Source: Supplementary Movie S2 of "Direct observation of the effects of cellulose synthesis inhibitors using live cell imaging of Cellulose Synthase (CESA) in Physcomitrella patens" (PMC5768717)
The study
The authors tag cellulose synthase (CESA) proteins, which make cellulose within complexes in the plasma membrane, with a fluorescent protein in the moss Physcomitrella patens. They film them in protonemal filaments, which extend by tip growth, and test two cellulose synthesis inhibitors, DCB and isoxaben.

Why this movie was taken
It is part of the basic description of the tagged proteins, apart from the inhibitor tests; no inhibitor is mentioned for it. The line is a ppcesa8 knockout expressing mEGFP-PpCESA8 from the rice Actin1 promoter. Single panel, greyscale: bright signal is mEGFP-PpCESA8. Imaging is by variable angle epifluorescence microscopy (VAEM), which favours signal at or near the cell surface. In this line the authors call signal levels low; they treat some bright objects in their movies as CESA-containing vesicles rather than complexes, judged by size, speed or brightness. One frame every 2 s for 10 min; printed clock is min:s. Scale bar 5 µm.

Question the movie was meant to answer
How is mEGFP-PpCESA8 distributed at the surface of a protonemal cell, and what, if anything, does it do over time?

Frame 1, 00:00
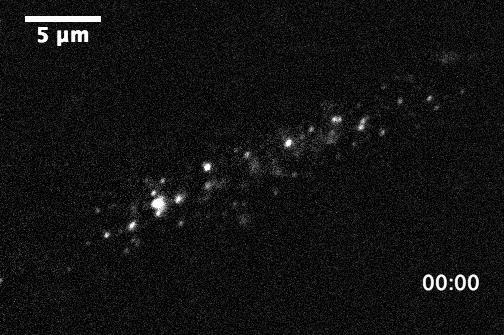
The protonemal cell is a walled cylinder that extends by tip growth, and it has to keep its wall strong while the wall expands. Cellulose supplies part of that strength. In land plants generally, CESA proteins assemble into complexes in the Golgi, travel in vesicles to the plasma membrane, and there spin glucan chains into microfibrils. Polymerisation is thought to push each active complex through the membrane, typically at a few hundred nanometres per minute or less, while vesicles and Golgi bodies move much faster on the cytoskeleton. Motion over the next ten minutes should therefore help separate working complexes from cargo.

At the start, the cell holds mEGFP-PpCESA8 in scattered, discrete puncta rather than as a continuous membrane coat, as expected for a protein packaged into complexes and compartments. The puncta lie in a strip a few micrometres wide, probably because only that part of the curved surface falls within VAEM illumination. They are unequal: many are faint and near the resolution limit, plausible single complexes, while several are much brighter and one body about 1 µm across, with smaller puncta against it, is probably a Golgi body or vesicle cluster. Hazy patches between them probably lie deeper in the cytoplasm. One frame cannot show which are synthesising cellulose.

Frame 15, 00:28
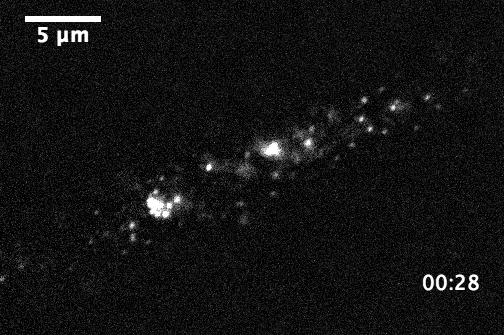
The cell already shows three kinds of mEGFP-PpCESA8 behaviour: particles that creep, particles that hold their place and others that come and go within seconds. More than ten faint, isolated puncta along the strip each move steadily by 0.15–0.2 µm in 28 s, about 0.4 µm/min. Some go one way along the cell and others the opposite way, so drift cannot carry them. In Arabidopsis, complexes travel at a similar pace (0.35–0.4 µm/min; PMC6161165), which makes these good candidates for working complexes. A bright punctum between the two large bodies and the brightest puncta in the original cluster shift by less than 0.1 µm. These may be tethered vesicles or complexes that are not yet active.

Hazy patches rearrange within seconds, and a body about 1 µm across, absent at 00:24, is present farther along the cell at 00:28. This is too fast for a synthesising complex, so it is probably a Golgi body or vesicle group carried into the illuminated layer.

The original bright body stays put but widens to roughly 1.5 µm and resolves into many puncta, favouring a cluster over one compartment. Vesicles may be gathering there or delivering CESA to the membrane; deeper puncta rising into view could look the same.

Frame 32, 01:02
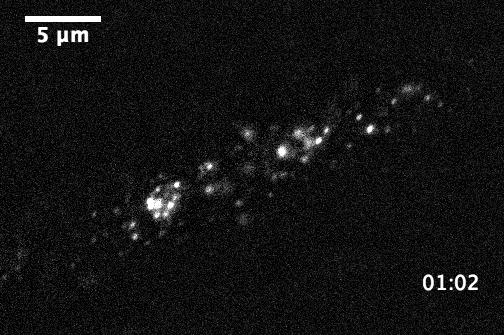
The cell's mEGFP-PpCESA8 keeps moving at a pace suited to cellulose synthesis in many places at once. Faint puncta beside the large cluster, between the bodies and in the far group each creep about 0.2 µm in 34 s, roughly 0.35 µm/min. Roughly as many head toward the far group as away from it, so each seems to be driven along its own path. This continues the motion seen by 00:28 and suits active complexes. The brightest puncta in the cluster still barely move.

Cargo behaves differently. The second large body shifts, spreads and then, over about 20 s, loses its haze, leaving one compact spot that stays put from about 00:44. A Golgi body or vesicle group may have moved off and left cargo tethered at the cortex. Elsewhere hazy bodies appear within seconds. One punctum in the far group brightens without moving, perhaps as a vesicle docks or a particle comes nearer the surface.

The original cluster looks looser, with puncta around a dimmer centre, but nothing shows their insertion into the membrane.

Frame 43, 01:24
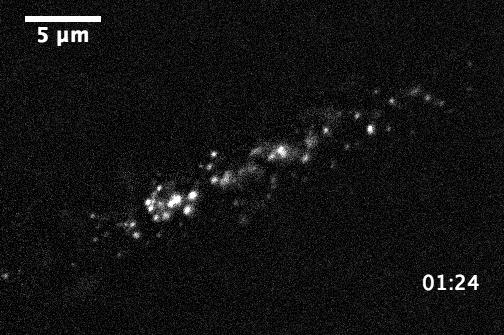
The cell keeps its anchored and mobile mEGFP-PpCESA8 apart. The compact spot left by the second large body holds within about 0.1 µm while hazy bodies pass over it. It flares and elongates near 01:16, then recovers by 01:20, so this was more likely passing cargo than growth. This supports the earlier suggestion that it is tethered at the cortex.

A bright punctum appears beside the original cluster by 01:06, moves outward slightly, then stays put from 01:10. A second joins it between 01:20 and 01:24. Vesicles may be leaving the cluster and pausing at the cortex, though arrival from deeper cytoplasm is equally possible. The cluster persists as puncta around a dimmer centre.

Between the bodies, a new punctum pauses about ten seconds, then shifts roughly 0.4 µm within 4 s while its neighbour holds still. That is too fast for synthesis and fits vesicle transport. Faint puncta along the strip continue to creep about 0.1–0.15 µm in 22 s, in both directions along the cell. This is a small step but continues the straight paths they have followed since the start. A bright punctum in the far group, in place since 00:22, still does not move.

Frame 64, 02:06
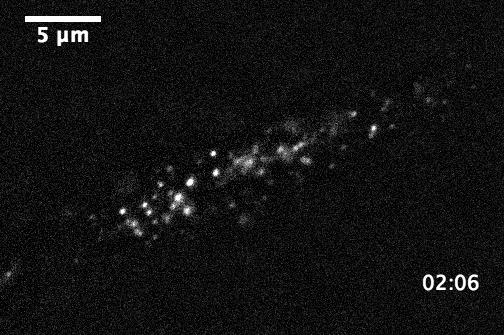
The cell is dispersing its original cluster, now as separate puncta leaving on separate paths. At least three cluster puncta that moved no more than about 0.1 µm in the interval to 01:02 now creep 0.25–0.3 µm in 42 s (about 0.4 µm/min), in differing directions, enlarging the dim centre. In the far group, the bright punctum that appeared at 00:22 and held its place for about a minute and a half likewise begins to creep. In Arabidopsis, a delivered CESA vesicle typically stands still for 60–90 s and then moves steadily as an active complex (PMC8745698). The same sequence would explain what happens here, so the cluster was probably a local burst of delivery, though fusion itself isn't visible. The two bright puncta that joined the cluster's other side by 01:24 still hold within 0.1 µm, so whole-cell drift cannot explain the spreading.

Cargo remains much faster. One bright punctum beside the cluster is gone by 01:32. On the cluster's outer side, another shifts about 0.4 µm in 6 s, then stays put from 01:38, as a vesicle tethering at the cortex might. Two more bright puncta appear between 02:00 and 02:06, while a round hazy body disappears, probably back into deeper cytoplasm.

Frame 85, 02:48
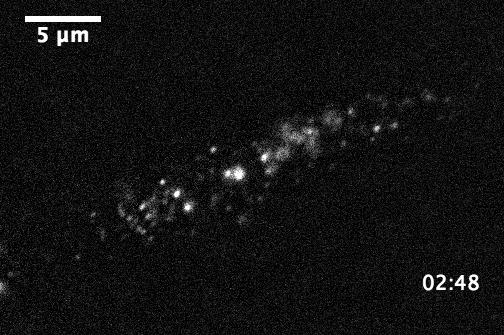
The cell sets more of its paused mEGFP-PpCESA8 in motion, which links arrival at the cortex to slow travel. The two brightest cluster puncta arrived by 01:08 and 01:24 and then stood still until about 02:06. Each now creeps 0.2–0.25 µm in 42 s (0.3–0.35 µm/min). A bright punctum between the bodies makes the same change. All three happen to move mostly sideways, but local cell movement isn't carrying them: elsewhere about as many puncta creep toward the far group as away from it, and a hazy body below them stays where it was. Vesicles that docked, delivered complexes and let synthesis begin would produce this order of events, although neither fusion nor synthesis is visible. The cluster's outer puncta dim, perhaps through loss of CESA, bleaching or movement out of the illuminated layer.

Cargo stays faster. The two bright puncta that arrived by 02:06 are gone by 02:12, implying brief pauses. One punctum holds its place from 02:34; a hazy body lies against it at 02:40 and is compact and bright by 02:48, probably a Golgi body or vesicle group pausing at the cortex. Another punctum farther along stays put from 02:20 as haze rearranges around it, consistent with tethering.

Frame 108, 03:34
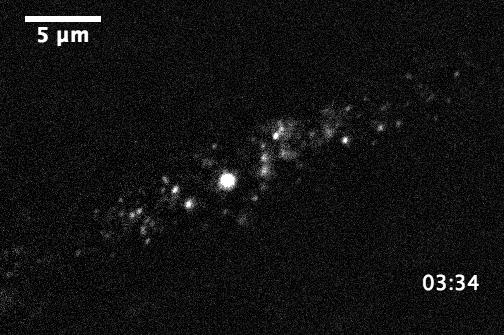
The cell's slow mEGFP-PpCESA8 keeps to straight, independent paths, as complexes driven by synthesis should. Over these 46 s the two brightest cluster puncta continue sideways by about 0.25–0.3 µm without changing pace. The punctum in the far group that set off before 02:06 moves 0.25 µm along the cell, while others nearby go about 0.3 µm the opposite way. Below the brightest body two faint puncta move in other directions again, and a hazy body beside them stays still. Synthesis itself remains unseen.

Cargo moves in stops and jumps. The small punctum beside the brightest body appears to leave it, covering nearly 2 µm in 16 s, so their pairing was brief. That body holds near its place, looks ring-like at 03:04, then shifts about 0.7 µm after 03:18 as a bright, round, 1 µm object, probably a Golgi body or vesicle group carried nearer the membrane. Farther along, a punctum pauses, jumps about 0.6 µm between 03:12 and 03:18, then stops again, while another stays fixed beneath shifting haze, as tethered vesicles might.

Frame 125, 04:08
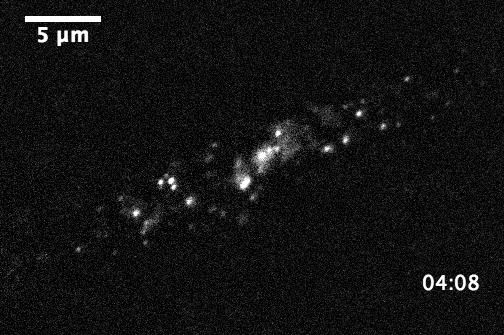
The cell keeps replacing the CESA-bearing cargo in this cortical strip while a slower set of particles persists. The brightest body breaks up: it shrinks by 03:40, appears as two adjoining spots at 03:46, and by 03:56 leaves only haze. A compact bright body then lies about 1.2 µm away at 04:08. It could be the same Golgi body or vesicle group returning to the illuminated layer, or another one. Beside it, a second hazy body gathers over a chain of puncta from about 03:52 and stays there.

Two bright puncta join a resident one by 03:56 and 04:02, and all three then hold together. They are probably vesicles tethering, perhaps dropped by passing cargo, but their fusion with the membrane is not visible. Other arrivals vanish within seconds.

Meanwhile, the puncta that left the old cluster and the far group's pausing site continue steadily, about 0.2 µm in 34 s (0.35 µm/min). Across the strip, travel toward the far group and away from it is about equally common, as expected if each complex follows its own path. A faint punctum below them barely moves. It moved faster earlier, so its activity may not be constant.

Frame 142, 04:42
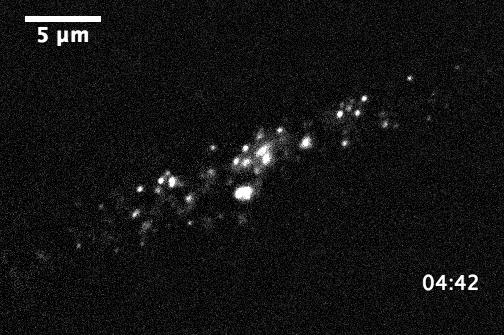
The cell's slow mEGFP-PpCESA8 particles keep up their independent travel. The long-lived punctum above the central haze creeps steadily about 0.2 µm in 34 s (roughly 0.4 µm/min). A punctum in the far group creeps equally steadily in nearly the opposite direction, while a bright neighbour moves only about 0.1 µm. The neighbour is newly arrived: a short streak of signal stops there at 04:10 and is a single punctum by 04:12, probably a vesicle tethering, so it may still be in its pause. Complexes driven along separate paths by cellulose synthesis would look like this, although polymerisation itself is not visible.

Cargo still comes and goes. The brightest body slides about 0.7 µm by 04:20, then stays near there and brightens, probably a Golgi body or vesicle group held closer to the membrane. The hazy body beside it thins by 04:24, and by 04:42 several bright puncta occupy that region, perhaps vesicles newly at the cortex. Two of the three grouped puncta draw together into one elongated spot, which could be overlap rather than fusion. Elsewhere, an arrival at 04:20 holds its place, as a tethered vesicle might.

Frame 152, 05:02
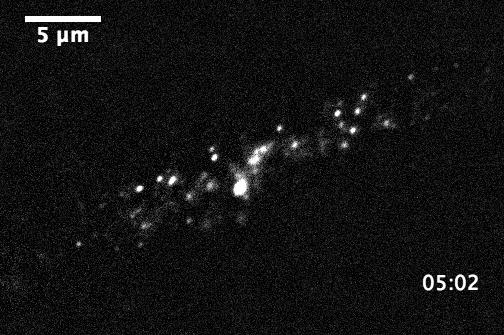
The cell is shuttling CESA-bearing cargo quickly through the middle of this strip while puncta on either side creep or hold their places. The several bright puncta I suggested at 04:42 were vesicles newly at the cortex were mostly gone by 04:46, so they were more likely cargo passing through. The haze there rearranges within seconds into strands roughly along the cell's long axis, and by 05:02 one reaches the brightest body, which has shifted about 0.4 µm. This could be vesicles strung along cytoskeletal tracks, or a Golgi-derived compartment being stretched; neither is labelled.

Two arrivals behave differently: one beside a faint resident punctum from 04:46, and one among the strands from 04:48, stay put to 05:02, as tethered vesicles might.

Most long-lived puncta advance 0.1–0.15 µm in these 20 s, which is the same 0.35–0.4 µm/min as before. They go both ways along the cell in similar numbers, so shared drift does not account for it. The far-group punctum that arrived at 04:10 has joined them, moving about 0.13 µm away from that end, so it too seems to have gone from pausing to travelling.

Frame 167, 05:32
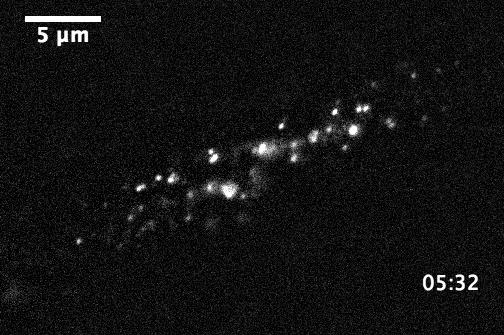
The cell appears to send CESA-bearing cargo repeatedly along one cortical route, which favours a cytoskeletal track over the stretched compartment I considered at 05:02. Puncta line up from the central bodies toward the far group at 05:22, thin out by 05:28 and line up along nearly the same path at 05:32. The brightest body, probably a Golgi body or vesicle group, slides about 0.8 µm away from the strand, mostly after 05:12, and becomes dimmer and broader. The strand linking it to the upper bodies narrows, then fades.

In the far group, one bright punctum is gone by 05:08 while another appears about 0.7 µm away, beside a resident, and stays there. This could be a jump or a replacement.

The slow puncta continue to diverge: two creep about 0.2 µm in 30 s in different directions, and a third moves nearly opposite to them. At roughly 0.4 µm/min, this fits complexes propelled by cellulose synthesis, though polymerisation itself remains unseen.

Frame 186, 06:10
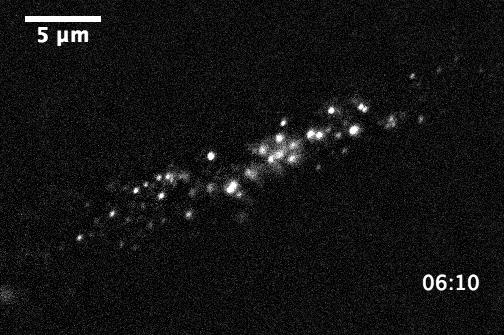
The cell now seems to be leaving CESA-bearing cargo at the cortex as mobile compartments pass. Near the far group, a bright cluster present at 05:38 and 05:44 resolves by 05:52 into two puncta, which then hold within about 0.1 µm. Above and within the central haze, puncta first in place by 05:44 and 05:52 also stay put, as do two new ones at the opposite end of the strip. They look like tethered vesicles or newly delivered complexes; membrane fusion isn't visible.

The brightest body dims at 05:44 as a strand joins it to the upper bodies, then is compact again nearby by 05:52. This reopens the stretched-compartment explanation I disfavoured at 05:32. The close pair beyond it becomes one round spot by 06:04, through overlap, merging or loss of one.

Two long-lived puncta creep about 0.25 µm in 38 s (0.4 µm/min) in roughly opposite directions while a bright neighbour holds still, further support for synthesis-driven travel over drift.

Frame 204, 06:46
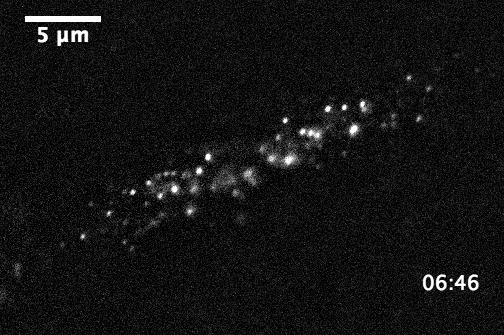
The cell breaks up its brightest CESA-bearing body while leaving most cortical puncta in place, so the large cargo is temporary. The body swells and brightens at 06:16, but by 06:22 a string of patches about 3 µm long stands in its place, leading away from the central haze. By 06:28 only diffuse signal remains. A vesicle group carried off along a track would do this, as would a Golgi-derived compartment stretching and then sinking out of the illuminated layer. At the same end of the strip, a faint line of signal forms at 06:22, fades, and reappears along nearly the same path by 06:46, which favours a reused cytoskeletal route.

Two bright puncta, one beside a resident near the dispersed body and one beyond the central haze, first appear by 06:34 and hold to 06:46, probably vesicles tethering or newly delivered complexes.

Slow puncta creep about 0.2 µm in 36 s (0.35 µm/min), in similar numbers toward the far group and away from it. At the strip's end the two outermost isolated puncta move toward the far group. A third, which arrived at 05:50 and paused about 20 s, moves the opposite way. Neighbours on opposed paths fit synthesis, not shared drift.

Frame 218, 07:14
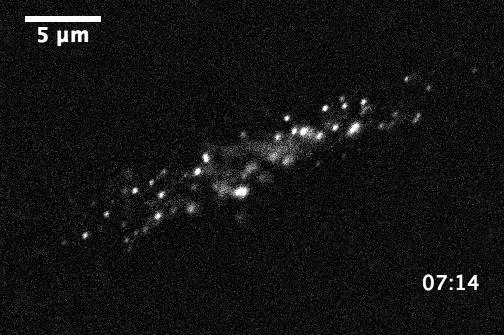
The cell's slow mEGFP-PpCESA8 gives a clean example of independent travel. At the end of the strip farthest from the far group, three isolated puncta a few micrometres apart creep about 0.16 µm each in 28 s (roughly 0.35 µm/min). The two outermost go toward the far group, while the one nearest the central haze comes the other way. All three move steadily, so neither flicker nor shared drift explains it, and complexes propelled by cellulose synthesis remain the better reading. In the far group, a bright punctum that has held its place for about two minutes begins to lengthen by 07:10, perhaps two particles starting to move apart.

Cargo still jumps. A bright punctum nearby is gone by 06:50, just as another appears about 2 µm away and then holds. One vesicle moving about 0.5 µm/s before tethering would fit, as would loss and a separate arrival. A row of faint puncta beside it lasts beyond 07:00 but has largely gone by 07:14, so some weak signals are also temporary.

Centrally, haze rearranges and spreads along the cell while a compact body about 1 µm across brightens by 07:10, probably a Golgi body or vesicle group nearing the cortex.

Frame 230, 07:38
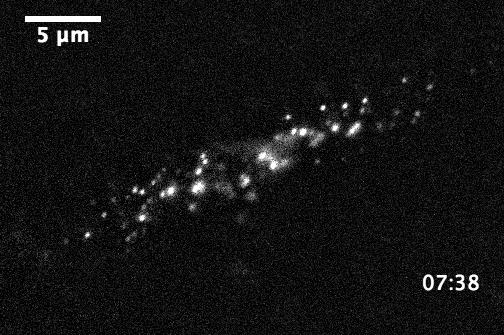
The cell is parking more CESA-bearing cargo at the cortex on the side away from the far group, but not every stop lasts. Two puncta in place by 07:22, one of them beside a resident, hold to 07:38. Both brighten, and one widens to about 0.8 µm, perhaps as more vesicles join it or it moves closer to the membrane. A third punctum, within the central haze, holds from 07:26. By contrast, the bright punctum beside the faded row shifts about 0.7 µm by 07:18 and is then lost, so any tethering was brief. By 07:34 a strand ends at a new bright punctum nearby, possibly cargo following a track.

The compact 1 µm body brightens and dims repeatedly in place before shrinking, more like a Golgi body or vesicle group moving in depth than CESA being made and lost.

At the strip's end, all three puncta followed earlier keep creeping at about 0.35–0.45 µm/min, two toward the far group and one away from it. This still favours independent, synthesis-driven travel. In the far group, the lengthening punctum stretches further along the cell, as it would if two particles within it were drawing apart.

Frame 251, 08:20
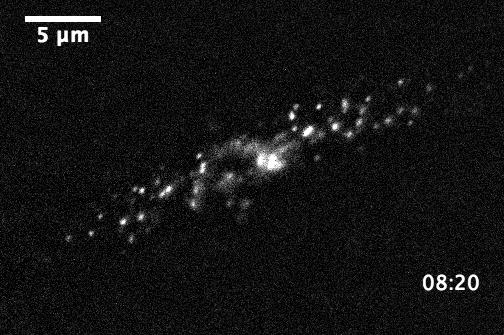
The cell sends two particles in opposite directions from one stopping point, its clearest sign yet that a paused punctum can release slow movers. The far-group punctum that held one place from about 05:08 and then lengthened now resolves into two puncta about 1 µm apart. They separate by 0.4–0.5 µm in 42 s, each moving at about 0.35 µm/min, and drift could not part them. A vesicle that delivered two complexes, or two vesicles tethered together, would both explain this. At the opposite end, three long-lived puncta still creep at about 0.4 µm/min, two one way and one the other, a sustained pattern that supports synthesis, though polymerisation remains unseen.

Cargo turns over in the centre. A compact body flares by 07:44, then dims to haze by 08:20, while the neighbouring group resolves into a row of puncta at 08:12 and is one bright mass at 08:20, probably shifting Golgi bodies or vesicle clusters. The punctum that had widened to 0.8 µm fades, so it was more likely temporary cargo or depth change than lasting CESA build-up. A new punctum near the strip's end holds from 08:00, as a tethered vesicle might.

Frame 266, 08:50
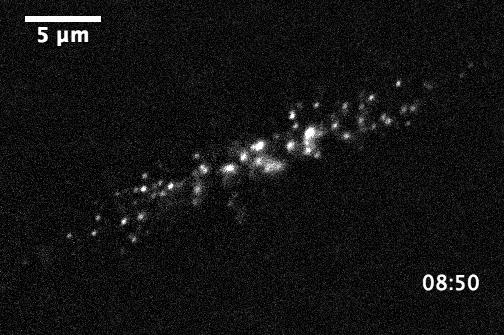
The cell clears much of its central CESA-bearing haze over these 30 s and leaves discrete puncta behind, which strengthens the case for passing compartments dropping cargo at the cortex. The bright central mass spreads and dims by 08:24. One punctum beside it then holds within about 0.1 µm from 08:24 to 08:50, and another toward the far group does the same from 08:30. These are plausibly tethered vesicles or delivered complexes, although thinning haze could also have uncovered particles already there.

Other cargo only passes: below the centre, a body nearly 1 µm across flares at 08:30 beside a hazy strand, and both are gone by 08:36, probably carried off or sinking deeper. By 08:50, new signal bridges the bright far-group body and the puncta below it.

At the strip's opposite end, two neighbouring puncta still creep about 0.2 µm in opposite directions (0.35–0.4 µm/min) while two others hold still. Nearby, an elongated spot resolves as one part moves about 0.3 µm from its partner. Independent, synthesis-driven travel remains the better reading.

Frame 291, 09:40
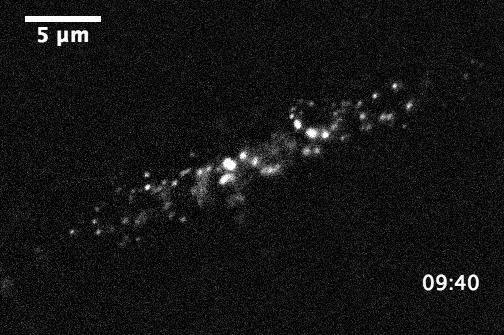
The cell still shows opposed slow movement at both ends of the strip. At the end away from the far group, two isolated mEGFP-PpCESA8 puncta creep about 0.3–0.4 µm one way in 50 s while the one that now lies between them moves about as far the opposite way. At the other end, two puncta move towards each other by about 0.3 µm each. At 0.35–0.45 µm/min, independent complexes driven by cellulose synthesis fit better than drift.

The far-group body loses its bridge to the two puncta below by 09:06 and brightens in place, while those puncta stay put, so passing cargo probably made the link. A neighbouring punctum brightens by 09:16 and another appears by 09:40, completing an arc around a dark gap; perhaps an organelle there excludes cargo, though none is labelled.

Two bright central spots dissolve by 09:06. Haze at one site condenses between 09:24 and 09:32 into a body about 1 µm across, with a second beside it by 09:40, probably Golgi bodies or vesicle groups rising to the cortex.

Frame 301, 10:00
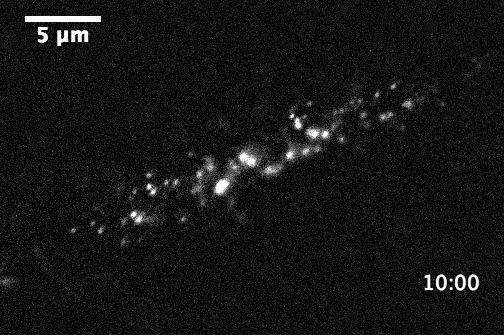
The cell ends the ten minutes with mobile mEGFP-PpCESA8 cargo still passing among puncta that hold or creep, but with more of the protein in view than at the start. The brightest puncta now number about 30, against about 20 in the first minute, and the strip's total signal is roughly a third higher. Net arrival at the cortex would do this; a small change in focus or angle could contribute.

The two central bodies, about 1 µm apart at 09:40, draw together into one bright round body by 09:50. It stretches toward the neighbouring puncta at 09:56, then is compact and largely separate by 10:00. Golgi bodies or vesicle groups may have merged or exchanged cargo, but overlap or one sinking deeper would look similar.

A new punctum beside the far group's lower pair holds from 09:54, as a tethered vesicle might. At the opposite end, another appears by 09:56 and is about 0.5 µm farther along by 10:00, much too fast for synthesis.

The three end puncta keep their opposed creep, about 0.1–0.2 µm in 20 s. They have done so since shortly after the third one arrived at 05:50, which makes synthesis-driven complexes the best reading.

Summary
The protonemal cell holds mEGFP-PpCESA8 in discrete puncta and larger bodies along a cortical strip. In land plants generally, CESA complexes assemble in the Golgi, reach the plasma membrane in vesicles and are pushed through it by cellulose synthesis. The movie shows motion that fits each stage.

Cargo is fast and temporary. Bodies about 1 µm across, probably Golgi bodies or vesicle groups, appear, stretch or disperse within seconds (03:40–03:56, 06:16–06:28, 09:40–10:00). Strands recur along similar paths (05:22–05:32, 06:22–06:46), probably on cytoskeletal tracks.

Some arrivals stop, wait and then creep. At least 15 bright puncta appear suddenly, stand still for about 20–130 s and then travel in straight lines; one forks into two opposed movers (05:08–08:20). An early cluster breaks up into puncta that leave on separate paths (00:28–02:48).

Slow travel runs throughout. About two-thirds of long-lived puncta move, at a median near 0.36 µm/min, in both directions along the cell, with almost no net drift. Signal in the strip rises by about a third, and bright puncta go from about 20 to 30.

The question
Largely answered for this strip. mEGFP-PpCESA8 lies in separate puncta of unequal brightness plus larger hazy bodies, not a continuous coat (00:00, 05:02, 10:00). The strip probably reflects illumination of a curved surface, so distribution around the cell is unknown.

Over time, large cargo is rearranged within seconds, some puncta pause, and many creep steadily from start to end. The study's inhibitor movies supply the test that this one lacks. In its untreated mEGFP-PpCESA8 control cell, most long-lived puncta creep at a similar pace. In the DCB and isoxaben cells, none of the 49 and 29 long-lived puncta that I followed exceeded 0.2 µm/min, with a median near 0.04. Each is one cell, and I took their unlabelled scale bars as 5 µm. The comparison makes synthesis-driven travel much the best reading.

The movie doesn't show membrane fusion or the identity of any single punctum. Tethered vesicles could resemble resting complexes, changes in depth can mimic arrival or loss, and a focus change could account for some of the gain in signal.

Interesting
1. Puncta pause before they creep (00:22–02:06, 01:08–02:48, 04:10–05:02). In Arabidopsis, delivery vesicles stand still for 60–90 s before complexes move (PMC8745698), so the moss may use a similar sequence of docking, insertion and activation. I am confident of the motion, moderately of the cause. Co-image exocyst subunits, bleach the surface first so that only new arrivals show, and add DCB to ask whether arrivals still stop but never start.

2. Slow puncta travel in opposite directions throughout, including two from one site (07:10–08:20). Complexes seem to follow paths with no single polarity toward the tip. Co-image microtubules, then depolymerise them, to see what sets the paths.

3. A faint hazy body below the centre stays within about 0.3 µm throughout (00:00, 02:48, 05:02, 07:38, 10:00) while other cargo moves. It could be an immobilised CESA compartment or autofluorescence. Its persistence is clear, its identity unknown, and it also argues against large drift. Image untagged cells, add Golgi and endosome markers, and photobleach it to test for CESA exchange.

